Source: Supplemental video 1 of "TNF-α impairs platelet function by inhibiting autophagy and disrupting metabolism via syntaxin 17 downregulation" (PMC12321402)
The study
The authors compare platelets from healthy people with platelets from patients with JAK2 V617F polycythemia vera, a blood disease with raised TNF-α, and use drugs, mice and a cell line to study autophagy, metabolism and clotting.

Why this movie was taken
It is the healthy control recording of the platelet strength assay, run on the ATLAS system; a companion movie shows patient platelets. Sensors measure the force that platelets exert as they contract within a clot. The assay covers the first 10 minutes of clot contraction. The view is an array of sensor sites, most marked by numbered circles, in blue-to-green false colour. Circles, crosses, white outlines and small blue numbers are drawn over the image; their meaning, and that of the colours, is not stated but they are probably software tracking and readouts. No clock or scale bar is visible in the frames supplied; frame interval and movie duration are not given.

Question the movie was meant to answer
What contraction force, if any, do healthy platelets exert on the sensors early in clot formation, and how does it vary over time and between sites?

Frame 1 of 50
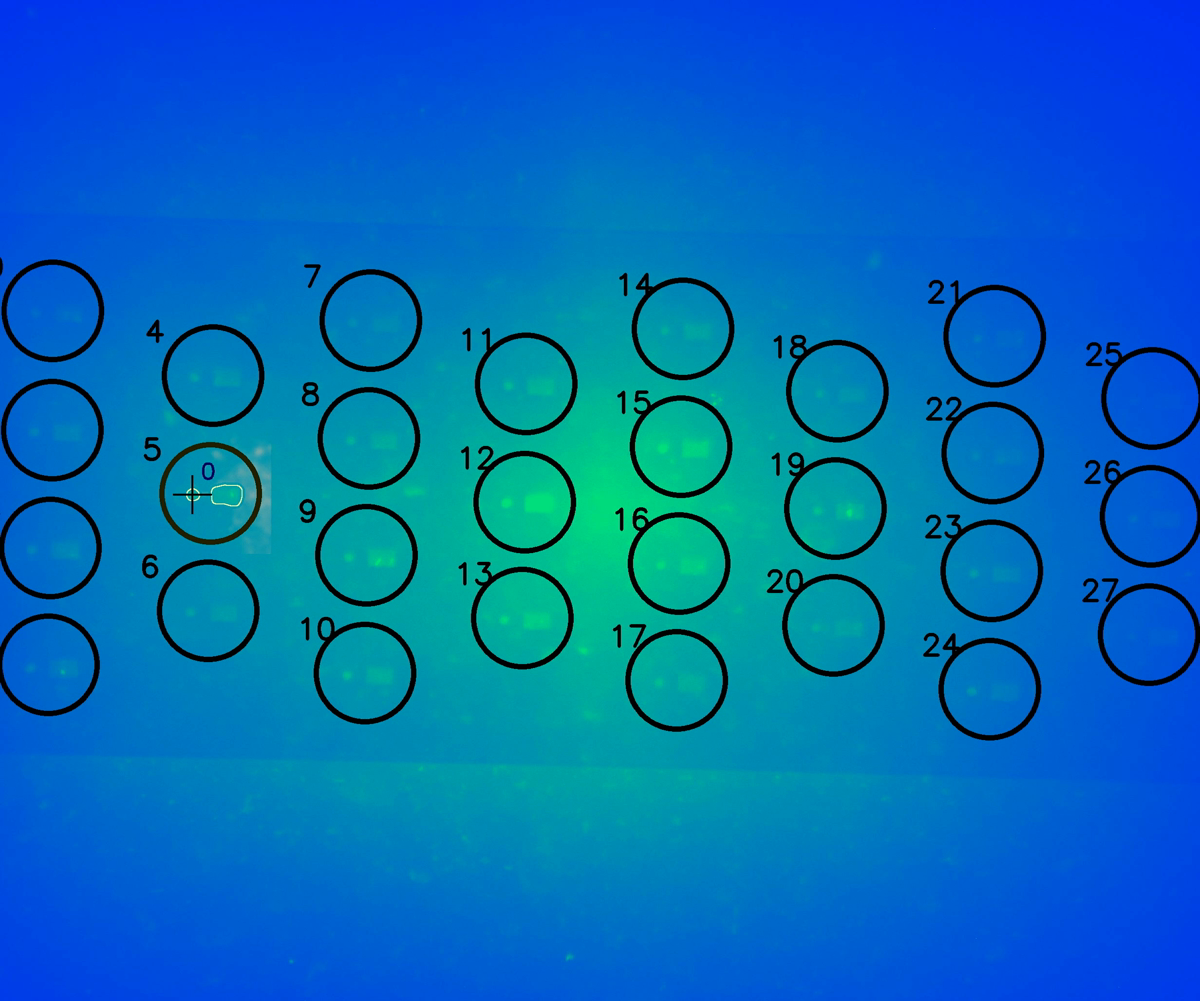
Platelets in healthy blood are about to be asked how hard they can pull. Each circled site holds a small round spot beside a larger rectangle, which fits the published block-and-post design of this type of assay: a rigid block and a flexible post. In that design, blood flows through a channel and over the block. The local rise in shear, with von Willebrand factor on the surface, captures platelets through GPIb and activates them. Integrin αIIbβ3 then links them to one another, and myosin IIA pulling on actin shortens the aggregate. Because the clot bridges both structures, contraction bends the post toward the block, so post displacement reports force. This work costs ATP, which is why the assay suits a study of platelet metabolism and autophagy.

At this moment the platelets show no sign of a bridging clot. Post and block remain separate, with a clear gap, at the sites where both can be resolved, including site 5, where software appears to be tracking them. Small bright specks on the blocks at sites 9 and 19 could be the first adherent platelets, but debris is equally possible. The brighter centre of the array probably reflects uneven illumination rather than more platelets. This frame therefore serves as a near-unloaded baseline.

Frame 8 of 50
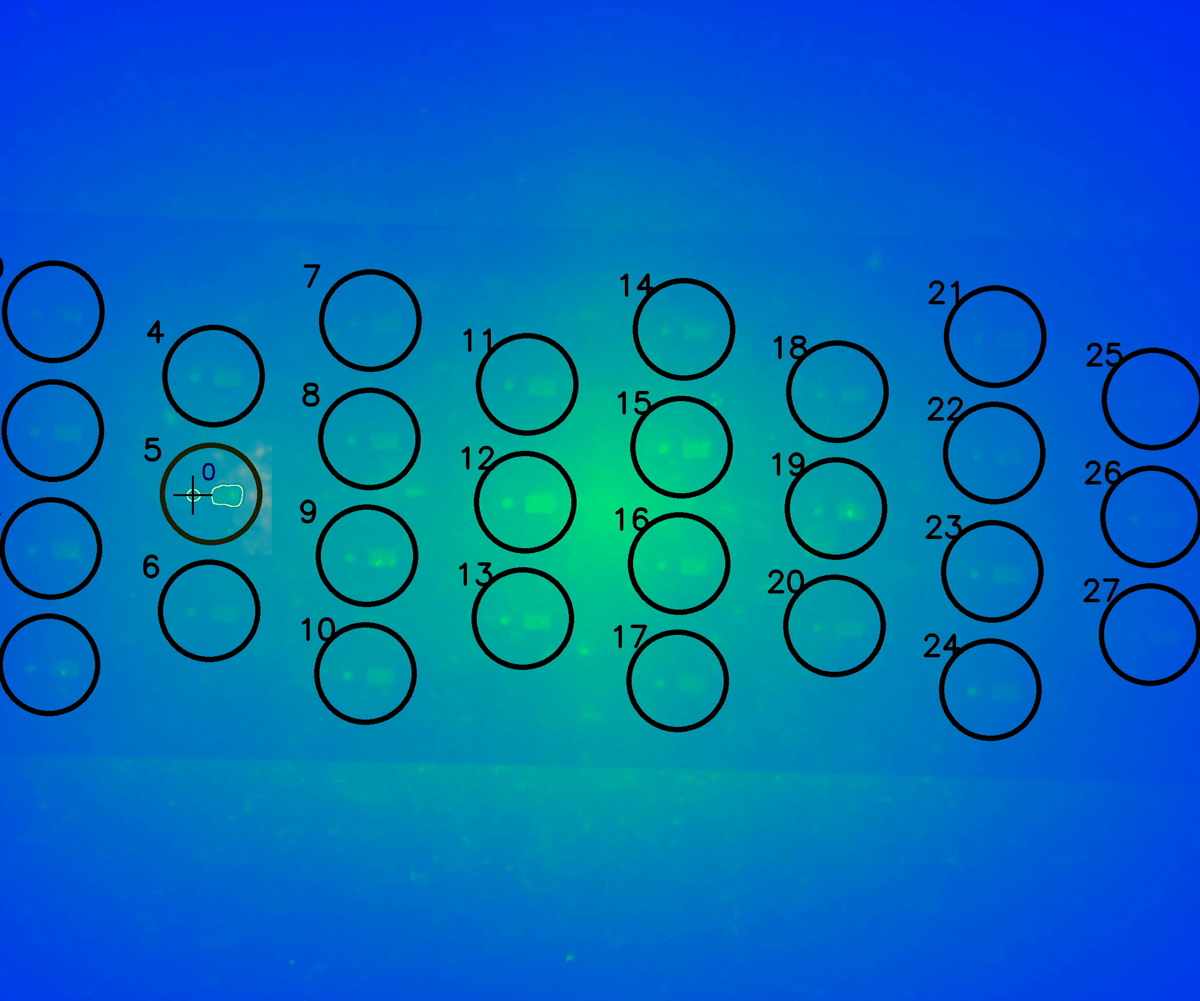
The platelets still exert no visible pull on the sensors. Post and block keep the same gap at every site where both can be resolved, including tracked site 5, and no new material spans any gap. The whole array shifts very slightly together, which is drift; contraction would move posts relative to their own blocks.

The bright specks on the blocks at sites 9 and 19 have neither grown nor spread. This weakens the idea that they are recruiting aggregates and makes debris or a surface defect more likely, although a few stable adherent platelets remain possible.

Nothing yet shows that blood is reaching the sensors: the brightness of the channel and of the regions beside it is steady, with no darkening of the kind absorbing red cells should cause. These frames may therefore precede the blood altogether, in which case the absence of force says nothing about how soon platelets pull. Small forces could also fall below what the eye can resolve at this magnification.

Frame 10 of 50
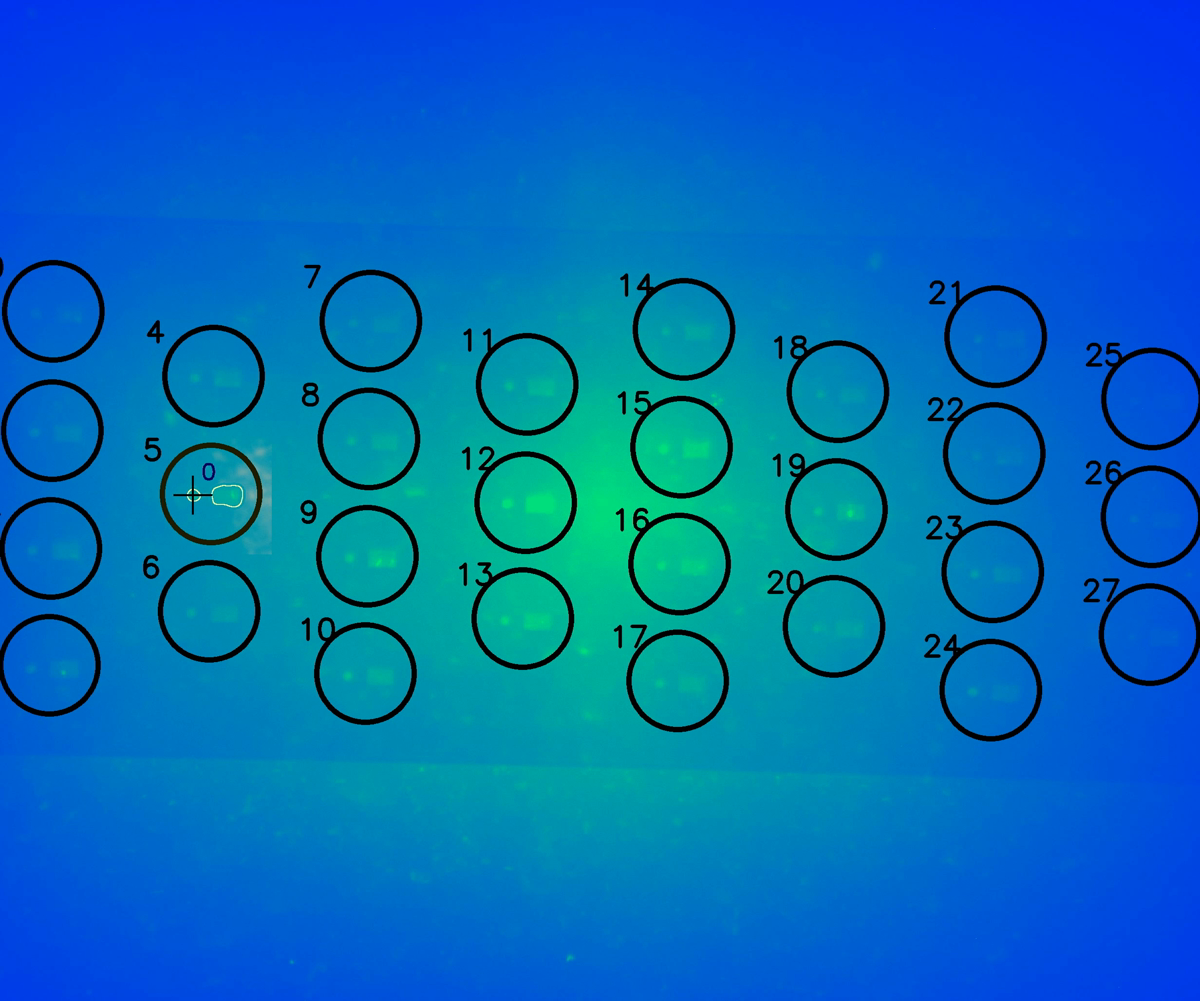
The platelets still produce no visible contraction. Over these two frames each post keeps its distance from its own block wherever both can be resolved, including tracked site 5, and no aggregate spans a gap. The "0" beside site 5 is also unchanged, but it could be a label as easily as a force reading, so it is not independent evidence of zero load.

The bright specks on the blocks at sites 9 and 19 again stay the same size and in the same place, so nothing suggests they are seeding platelet recruitment.

The quiet is shared across the array and the channel keeps its brightness, so the simplest reading is that too little blood, or none, has reached the sensors. A few adherent platelets without a bridge to the post would look the same, because their myosin tension would not reach it.

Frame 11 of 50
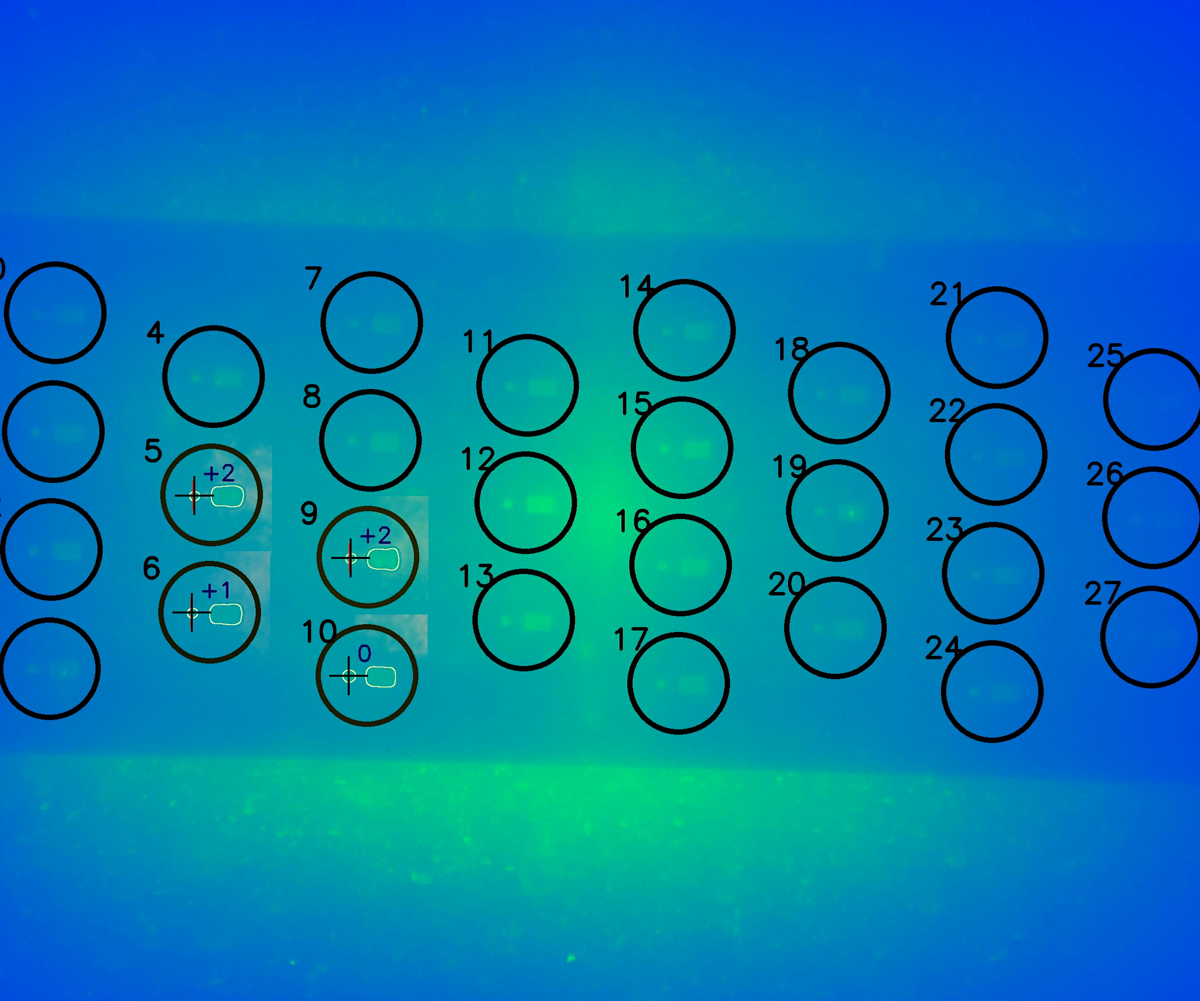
Blood has probably just reached the sensors, so platelets may only now be meeting the blocks. In a single step, the strip holding the array darkened relative to the regions on either side, and posts, blocks and the bright specks at sites 9 and 19 lost contrast. Red cells absorbing light in the channel would do this, although a change in illumination or image scaling could too. If blood is the cause, the quiet before it was largely a blood-free baseline rather than a biological lag.

Platelet contraction is still not evident: gaps remain open, and no aggregate bridges them. Site 5 now reads +2 instead of 0, so that number is a changing readout, not a label. Newly tracked sites 6, 9 and 10 read +1, +2 and 0. With units unknown and contrast changing simultaneously, such small values could be tracking noise as easily as the first pull.

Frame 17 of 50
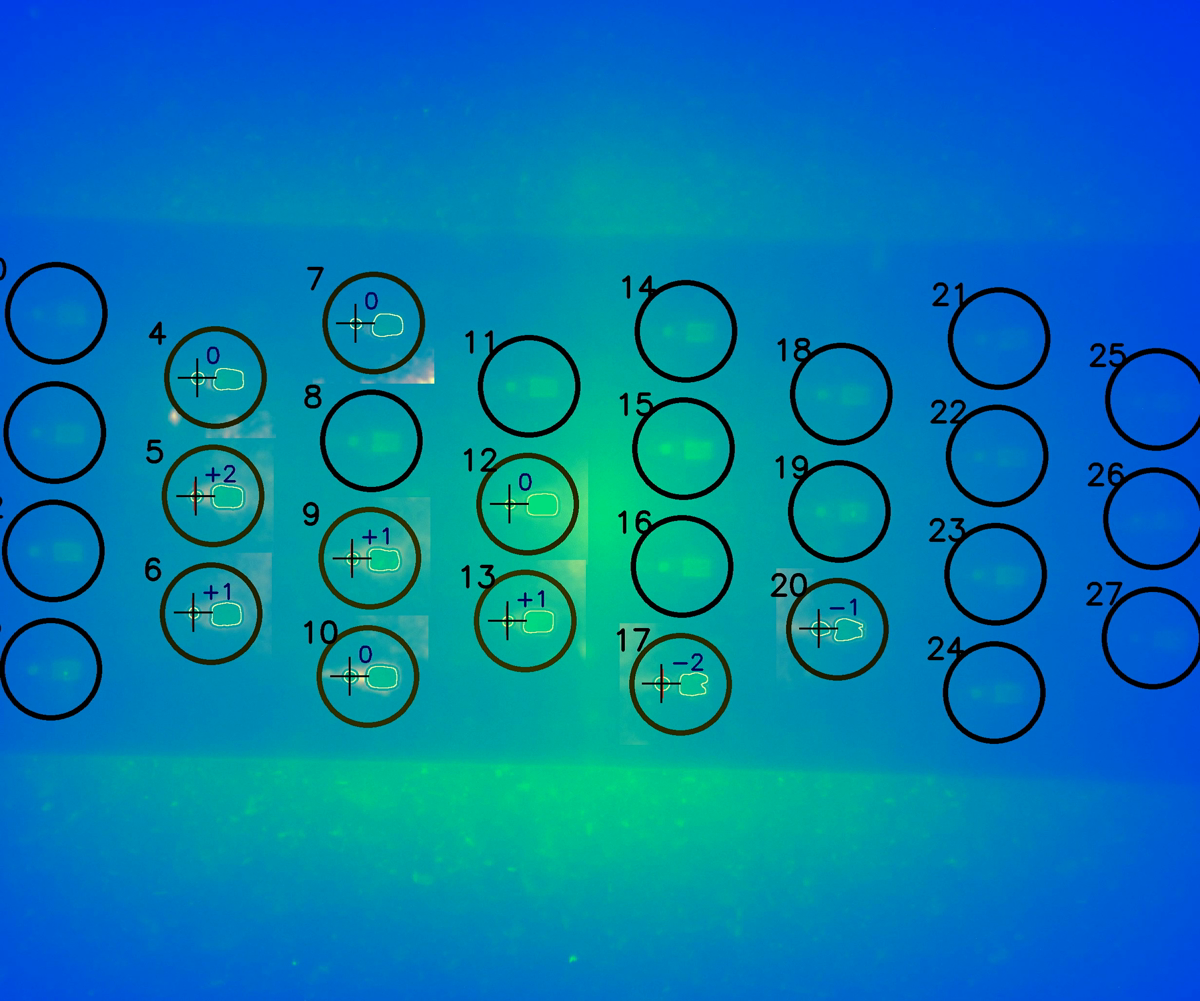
The platelets still show no sustained pull, although they may be starting to collect at some blocks. Site 5 flickers between +1 and +2, site 9 does the same, site 6 moves between 0 and +1, and site 10 stays at 0, so none climbs steadily as a tightening actomyosin network would make it. Sites 17 and 20, newly tracked, read −2 and −1. If positive means the post moving toward its block, contraction cannot explain these values, so they probably mark the noise or zero error, perhaps with some flow drag on posts.

At site 10, a brighter patch has appeared around the block, as expected if platelets are adhering there, but the locally altered contrast in tracked areas could also produce it. Its unchanged reading suggests that any such aggregate is not yet transmitting force to the post. Tracking has spread from four sites to ten, probably reflecting software detection rather than ten clots forming. The notched block outlines at sites 17 and 20 are likewise probably poor edge detection, since the blocks are rigid.

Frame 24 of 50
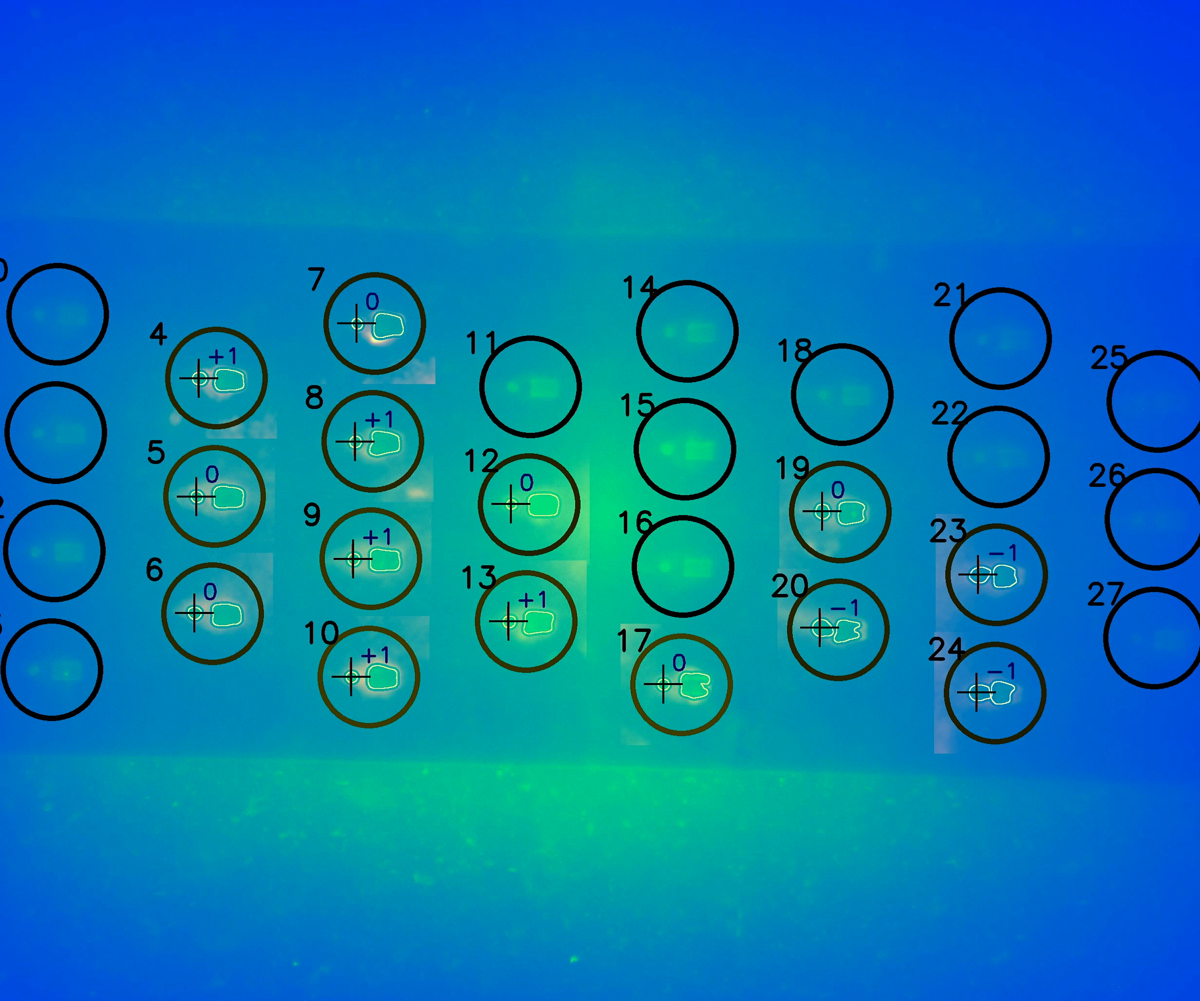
Healthy platelets are probably accumulating around many of the blocks, but they are still not pulling measurably on the posts. At site 17 a pale halo now surrounds the block, and its reading has crept from −2 to 0. Adhering platelets thickening into an aggregate that begins to reach the post would do this. So would noise: site 5 fell from +2 to 0 over the same interval, and site 20 dipped briefly to −3 and returned to −1. Site 10, whose patch has become more diffuse, gained only one unit.

Sites 8, 19, 23 and 24 are newly tracked and read between −1 and +1, and gaps remain open wherever resolvable. Tracking has now reached 14 sites without a shared rise in force. It does not mark where platelets attach: a faint glow is also growing around blocks that are not tracked, including 14 to 16 and the column beyond sites 4 to 6, where no tracking overlay can create it. Aggregates that shut out light-absorbing red cells could glow in this way. Posts in that column have not measurably moved, so attachment is spreading ahead of contraction. Platelets would then still be building the αIIbβ3-linked, probably fibrinogen-bridged network needed to carry myosin tension to the post.

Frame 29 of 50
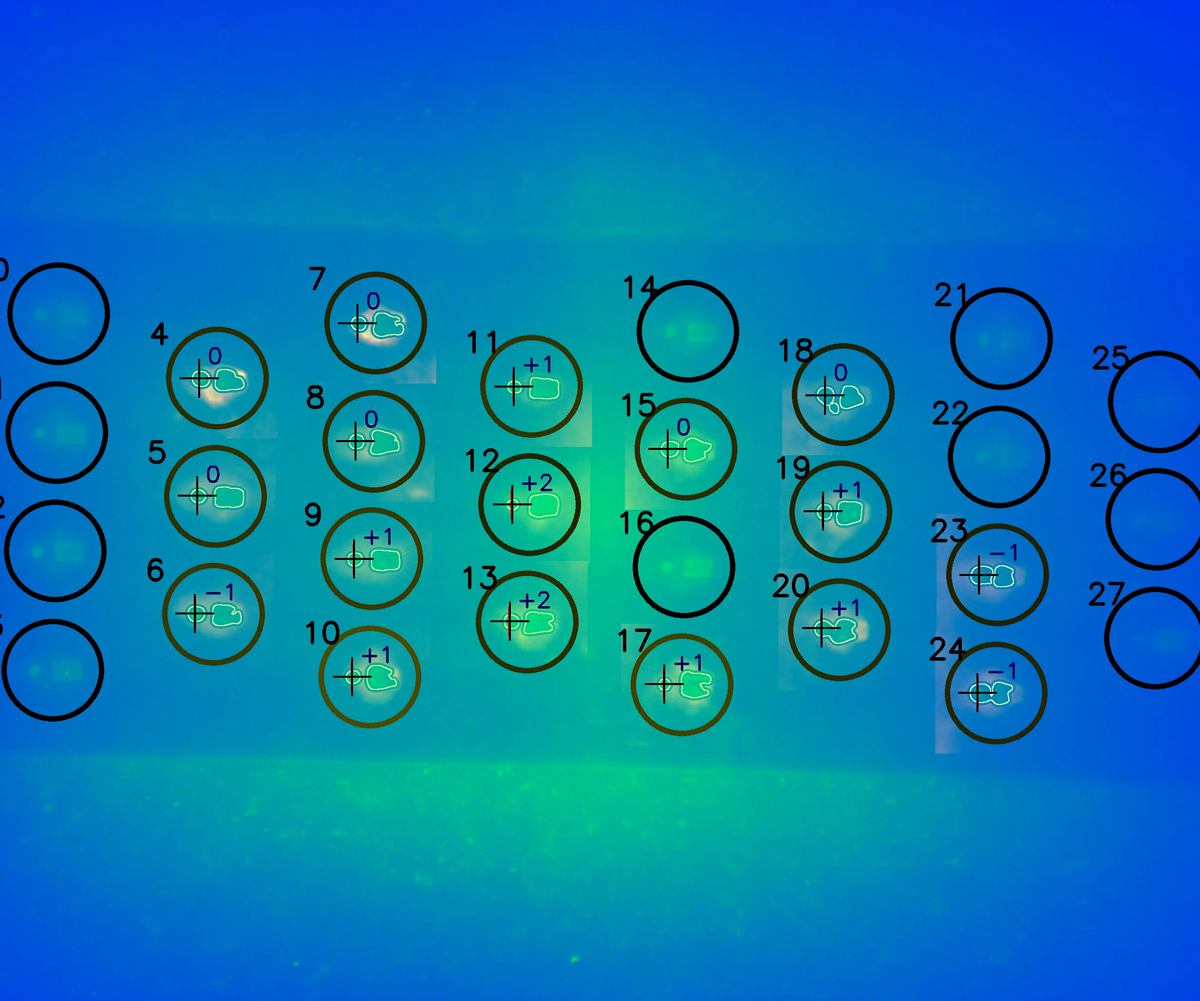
Healthy platelets are probably adding mass to some aggregates, and a few sites hint at a first pull. Site 12 rose from 0 to +2 and held there for three frames, site 20 went from −1 to +1, and site 17, at −2 earlier, reached +1. An aggregate that has just linked block to post, letting myosin IIA tension reach the post, would produce such slow gains. They remain within the earlier noise, however, and sites 5, 6, 8 and 9 flicker or slip. No post visibly bends.

Bulk and pull do not go together: site 4 gained the brightest patch beside its block while its reading dipped from +1 to −1, then 0. Those platelets may be attached to the block without a taut connection to the post.

Block outlines have become notched at sites where they were smooth, including 4, 6, 8 and 10. I had blamed edge detection alone; platelets partly covering the edges could now contribute.

